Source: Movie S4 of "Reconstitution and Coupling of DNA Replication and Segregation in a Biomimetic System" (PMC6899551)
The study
The authors rebuild DNA replication and DNA segregation from purified parts, as modules for a minimal synthetic cell. For segregation they use the ParMRC system of E. coli plasmid R1: ParM, an actin-like ATPase that forms filaments; parC, a centromere-like DNA; and ParR, an adapter that binds parC.

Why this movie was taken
It follows the cell-free bead reaction over time. There are no cells. Streptavidin beads of 300-350 nm carry Cy3-labelled parC DNA and are mixed with 5 µM ParM (30 % Alexa488-labelled, green), 250 nM unlabelled ParR and methyl cellulose; 10 mM ATP starts the reaction. Widefield fluorescence, single panel. Only green is evident in the frames supplied, so the beads' own Cy3 signal is not seen there. 20 s per frame, 31 frames, about 10 min. Scale bar 5 µm. No clock is printed.

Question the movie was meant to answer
How do the ParM structures and the beads behave over time, and do bead positions relative to one another change?

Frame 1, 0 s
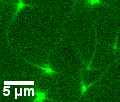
This cell-free reaction rebuilds the plasmid R1 segregation machine. Each bead stands in for a plasmid: its parC DNA gathers ParR, and the ParR-parC complex captures ParM filament ends. In earlier work, free ParM filaments are dynamically unstable, whereas ParR-parC at one end and antiparallel pairing with a second filament stabilise them, so a growing bipolar spindle pushes two plasmids apart (PMC3794156). The movie asks whether ParM can link and move beads this way.

ParM has already polymerised, so ATP was probably added before this frame, and its bundles already reach from aster to aster. The central aster's long side ray does not stop after 4 µm: it continues as a thin, bowed line, about 14 µm along its curve, to the upper-left aster. A second thin arc, about 11 µm long, runs from the small faint aster to the bright upper-right one, and the two-armed aster sends a ray of about 6.5 µm to the edge of the field. Bowing suggests that bundles grew between bodies that could not separate freely, or were bent by flow. The foci probably mark beads, but without Cy3 signal this is inferred, and they look wider than one 300-350 nm bead, so dense ParM, blur or clusters may contribute. One frame cannot show growth or pushing.

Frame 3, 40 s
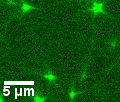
The early ParM network thins over these 40 s, but one bundle still links two bodies at 40 s. The arc between the upper-left and central asters is much weaker at 20 s and no longer continuous at 40 s, as the central aster's long ray shrinks to a stub and its body turns. Free filament ends may be collapsing after ATP hydrolysis, although bundles rotating out of focus would look similar. By contrast, the thin bundle from the faint aster to the upper-right one spans about 11.6 µm at 40 s, and the two-armed aster still trails a faint long ray toward the edge. The linked pair stays about 11.5-11.6 µm apart, so this bundle connects bodies without visibly pushing them.

Most foci shift downward by roughly 1 µm, suggesting shared flow or drift, but the rightmost moves slightly upward. The two-armed aster travels about 2 µm, bringing it from roughly 6.6 to 4.7 µm from the central one. That is opposite to segregation, and no visible bundle joins those two, so diffusion or uneven flow is likelier there than filament-driven force.

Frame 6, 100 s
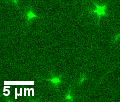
The long ParM link between the faint and upper-right asters breaks, or leaves focus, in this interval. It still spans about 11.6 µm at 60 s, is patchy at 80 s, and at 100 s only a thin ray from the upper-right aster points back along its line. The two bodies stay 11.6-12.0 µm apart throughout, so this bundle never behaved as an elongating spindle. Loss of one captured end followed by collapse would explain the remaining stub; tilting out of focus could look the same. The two-armed aster loses most of its side ray by 60 s, shows it faintly again at 80 s, then displays mainly an upward one, through filament turnover, tumbling or focus.

The asters wander by about 0.6-1.5 µm in different directions, and the lowest one leaves the field. The central and two-armed asters close further, from 4.7 to about 3.5 µm, in ever smaller steps and without a visible connecting bundle. ParM pushing should increase that distance, so uneven flow plus diffusion, probably slowed by methyl cellulose, remains the simpler explanation; a pull through overlapping unseen filaments is possible but unsupported.

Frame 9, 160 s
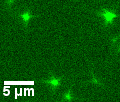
The ParM asters are still separate bodies. Some pairs now move apart, but no ParM bundle spans any gap. The faint aster to the right of the central one drifts from about 4.5 to 6.8 µm away from it, and the two upper asters separate from roughly 11.5 to 14 µm. The faint aster's average speed, near 40 nm/s, is comparable to published ParM spindle growth, so speed alone cannot rule out pushing. However, it and the bright upper-right aster both move, nearly pause from 120 to 140 s, then move again. That common rhythm suggests intermittent flow, although the right-edge aster moves the other way, so any flow is uneven.

The central and two-armed asters stop closing steadily, fluctuating between 3.3 and 3.8 µm, which weakens the idea of a sustained pull. Short rays keep changing direction, and the upper-right aster's thin ray is gone by 120 s. The faint and right-edge asters dim, through ParM loss or defocus, while the brighter bodies retain dense ParM.

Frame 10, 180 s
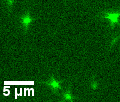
The ParM asters remain unlinked, and the separation noted earlier is not sustained for every pair. The faint aster moves about 0.8 µm downward, bringing it slightly nearer the central one (about 6.8 to 6.5 µm). A bundle growing between them should keep lengthening the gap, so this further favours flow and diffusion. The two upper asters still part, from about 13.8 to 14.4 µm, with no visible ParM between them.

The central aster approaches the two-armed one, from about 3.2 to 2.9 µm. Its body now has a short projection toward that neighbour, but a gap remains, so filament capture is only a possibility.

The faint aster changes from a streaked to a more compact form, while the structure near the right edge becomes a thin streak roughly 2 µm long. The streak is probably a ParM bundle, free or attached to an unseen bead. Tumbling into or out of the focal plane could explain both changes without growth or collapse.

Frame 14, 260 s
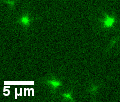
The ParM asters still form no spindle, and their spacings now fluctuate around steady values instead of growing. The central and two-armed asters go from about 2.9 µm to 3.4 µm at 240 s, then return to 2.9 µm. The projection that pointed toward the neighbour at 180 s has not become a visible link. A captured bundle elongating between them should have kept pushing them apart, so this reversible motion fits diffusion and weak flow better. The upper asters stop separating too, varying between roughly 13.4 and 14.4 µm.

The rays still reorganise. The central aster shows an upward ray at 200-220 s, then becomes a flatter body with opposed short arms. The bright aster loses its long sideways point and rounds into a core with short spikes, though its saturated centre hides any change in ParM amount there. Filament turnover could do this, as could tumbling. The right-edge streak broadens, sharpens and fades, probably as a bundle shifting focus. Dense ParM therefore persists around the presumed beads without producing detectable segregation.

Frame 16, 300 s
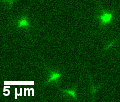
The central and two-armed asters move apart steadily, from about 2.9 to 3.4 and then 3.9 µm, but no ParM bundle is visible between them. The gap opens at about 25 nm/s, a plausible rate for growing ParM, so the last note's "steady values" no longer fits this pair. Spindle pushing should nevertheless show filaments along the axis joining the bodies. Instead, the central aster's clearest arm at 300 s lies nearly at right angles to it. Both bodies also move upward, the central one faster, which suits uneven flow plus diffusion. A thin or out-of-plane link remains possible.

Other pairs give no support for segregation: the upper asters stay 13.6-13.9 µm apart and the faint one is only slightly farther from the central one. The central aster's flattened body reorients and the two-armed one spreads its arms again, through tumbling or filament turnover. The right-edge streak sharpens into a line about 2 µm long, probably a ParM bundle lying back in focus.

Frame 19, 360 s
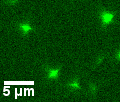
The ParM asters still form no spindle, and the steady separation of the central and two-armed asters stalls: their gap stays near 3.8-4.0 µm while the line joining them swings by about 15°. A bundle elongating between them should have kept widening the gap, so the earlier opening looks more like a drift excursion. Other spacings point the same way: the upper-left aster comes about 1.5 µm closer to the central one, and the two-armed aster nears the faint one.

The right-edge streak, probably a small ParM bundle, moves about 3 µm downward and toward the centre, mostly before 340 s. It shifts as a whole without lengthening, then blurs and dims, so transport and defocus explain it better than growth. Its descent while the lower pair rises again suggests uneven flow. Another ParM-rich body enters nearby from 340 s, without a clear link to it.

The central aster now shows several short arms and the upper-left one changes outline, through filament turnover or tumbling.

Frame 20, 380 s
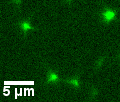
A ParM bridge now joins the central and two-armed asters. The two-armed body points toward the central one, and ParM fills the gap between them as a continuous narrow line, where 20 s earlier the same gap was dark. The bodies are still close, drawing in slightly from about 4.0 to 3.7 µm, so this looks like the moment of capture: filaments from one presumed bead meeting those of the other, perhaps pairing antiparallel. Pairing itself is a guess, because filament polarity is not visible and the two halos nearly touch. If the bridge is a spindle, it should now lengthen and push the pair apart.

Both bodies still move mostly across the line joining them, which swings by about 14°, so no push has begun. The upper asters rise together and stay near 13.6-13.9 µm apart, while the faint one sinks.

The central aster loses its upper arm but keeps a lower one, the two-armed aster's sharp outer arm is gone, and the upper-left aster shows a thin sideways ray. Filament turnover or tumbling could explain these changes. The ParM-rich body at the right edge nearly disappears, probably by drifting out of view or focus.

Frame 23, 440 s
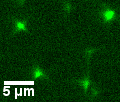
Two ParM-linked pairs now separate as spindles would. The central and two-armed asters, bridged at 380 s, part in even steps, 3.8 to 5.1 to 6.5 to 8.1 µm, near 70 nm/s along almost the same axis. ParM still spans the gap at 400 s, then the bridge thins until mainly short arms face each other across it. Steady, straight parting after a visible contact fits antiparallel filaments growing at both ParR-parC-held ends better than diffusion. In other work, ParM pushed parC beads apart inside vesicles at about 25 subunits per second, roughly 60 nm/s (PMC11164925). The two-armed aster does most of the moving until 420 s, then the central one moves alone, so drag, contact with other bodies or local flow also shapes who moves.

Meanwhile the former right-edge streak drifts to within about 4.1 µm of the two-armed aster by 420 s. A ParM line joins them at 420 s and is clear from body to body at 440 s, when the gap has grown to 5.4 µm. This is the likely start of a second push. The two-armed aster also comes within about 2 µm of the faint one and nearly merges with its ParM at 420 s, so it now has several possible partners.

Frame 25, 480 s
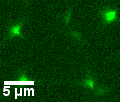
The two-armed aster goes on pushing away from the former right-edge streak, and the ParM line between them is still present as it stretches. It spans the 6.8 µm gap faintly at 460 s; by 480 s, at about 8.4 µm, only patches and a stub on the two-armed aster remain. The gap opens at about 70-80 nm/s, the same pace as between 420 and 440 s, so the bundle has probably thinned or tilted out of focus while continuing to lengthen. Its axis pivots by roughly 20°, and the streak does most of the moving.

The central and two-armed asters also keep their pace, from 8.1 to roughly 11 µm, although no ParM can now be followed between them. The two gaps therefore grow at nearly one speed. The bright upper-right aster moves only about 0.2 µm per 20 s and the upper-left one about 0.5 µm, so a flow through the whole field cannot explain this, though local flow could still contribute.

The streak and the faint body near the top converge from about 8 to 3 µm. No force between them is needed: the streak is being driven off the two-armed aster toward that body, which also drifts down. The two-armed and faint asters stay 2.1-2.3 µm apart.

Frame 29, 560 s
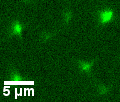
The two-armed ParM aster now changes partners and is driven back off the faint one. They stay about 2 µm apart until 520 s, with their ParM touching, then separate to 3.4 and 4.8 µm, near 75 nm/s and along a nearly constant axis. A faint ParM bridge fills the gap at 540 and 560 s. This repeats the earlier sequence of close contact, bridge and steady parting, so a growing spindle is the best explanation. The faint body barely moves, perhaps because it is held or larger, and the push therefore appears as one-sided motion. The aster's other arms splay away from its partner at 560 s.

The push reverses the aster's course. Its gap to the central one peaks near 14 µm at 520 s and shrinks to about 12 as it heads back. The streak also turns: a very faint, bowed line still runs to it from the two-armed aster at 500 s, 10 µm long, and is gone by 520 s, the likely end of that spindle. The streak passes within about 2 µm of the top body, then leaves it to 4.8 µm, trailing a short ParM tail at 540 s. A push off the top body would fit, but no continuous link is resolved. Moving off one neighbour, meeting another and being sent away again is to-and-fro motion.

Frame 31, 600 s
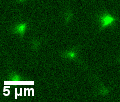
A ParM bundle now spans the whole gap between the two-armed aster and its faint partner, so this pair behaves as a spindle. They part from about 4.8 to 6.7 to 8.1 µm along an axis that swings only about 4°, at the same pace, near 80 nm/s, as since 520 s. At 580 s a thin line runs from body to body; at 600 s it is fainter, clearest beside the aster and fading toward its partner. The line lengthens with the gap, which antiparallel ParM filaments growing at ParR-parC-held ends would produce. Thinning may mean fewer filaments, or a bundle tilting out of focus.

The aster does nearly all the moving while its partner and the top body stay put, and the upper asters shift by less than 1 µm, so flow through the whole field cannot drive it. The streak also leaves the nearly stationary top body at a steady pace, from about 4.8 to 7.1 µm, without a resolved link, and comes within about 3.6 µm of the upper-left aster. The bright asters still hold dense ParM after 10 min. Without Cy3 signal, the moving bodies are beads only by inference.

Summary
ParM, an actin-like ATPase, forms filaments whose ends are captured by ParR bound to parC DNA. In earlier work, antiparallel pairing of captured filaments stabilised them, so growth pushed two parC cargoes apart. At 0 s, ParM is already gathered into asters, presumably around beads, and thin bowed bundles up to about 14 µm long link some of them. These early links do not visibly push: the upper-left to central one is broken by 40 s, and the faint to upper-right one lasts to 60 s and is gone by 100 s.

From 100 to 360 s the asters wander without a clear link. At 380 s a ParM bridge joins the central and two-armed asters at 3.8 µm, and they then part steadily to nearly 14 µm by 520 s. A second bundle joins the two-armed aster to the former streak at 420-460 s while that gap grows from 4 to 7 µm, reaching 10 µm at 500 s. From 520 to 600 s the two-armed aster is driven back off its faint partner, from about 2 to 8 µm, with a full bridge at 580 s. Dense ParM persists in the brightest asters to the end.

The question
ParM structures persist as ray-bearing asters for 10 min, and their relative positions clearly change. Three pairs show the same sequence of close contact, a faint ParM bridge and straight parting at 72-79 nm/s (380-520, 420-500 and 520-600 s). These rates resemble published ParM pushing of parC beads, about 60 nm/s, and filament growth, about 100 nm/s (PMC11164925). Bystander asters move little, so field-wide flow and diffusion do not explain the motion, although local flow may add to it. Bodies sent off one neighbour meet another and are sent away again, which fits the to-and-fro "pendeling" named in the movie list. ParM-driven pushing is therefore the best reading. It is not proven: the bridges fade as they lengthen, polarity is unseen, no Cy3 signal identifies the beads, and this movie has no control without ParR.

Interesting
1. Long bundles between asters are commonest early, and the haze is dimmer by 600 s. An initial burst of polymerisation may give way to fewer, shorter filaments as free ParM falls. Confidence is low, since bleaching or defocus could do the same. Varying the illumination dose, replenishing ATP and measuring filament lengths by TIRF would test this.

2. The three linked pairs part at nearly one constant speed although their bodies differ greatly in brightness and the gap grows several-fold. Subunit addition, not drag or bundle length, may set the pace. Confidence is moderate, with only three pairs. Varying ParM concentration and methyl cellulose would separate growth-limited from drag-limited motion.

3. Pushing is often one-sided: the faint partner barely shifts while the two-armed aster moves at nearly 80 nm/s. The still body may be stuck, larger or held by other filaments. This is uncertain. Cy3 imaging of the beads, inert tracer beads for flow, and ParR-free and ATPase-dead ParM controls, imaged faster in three dimensions, would test it.

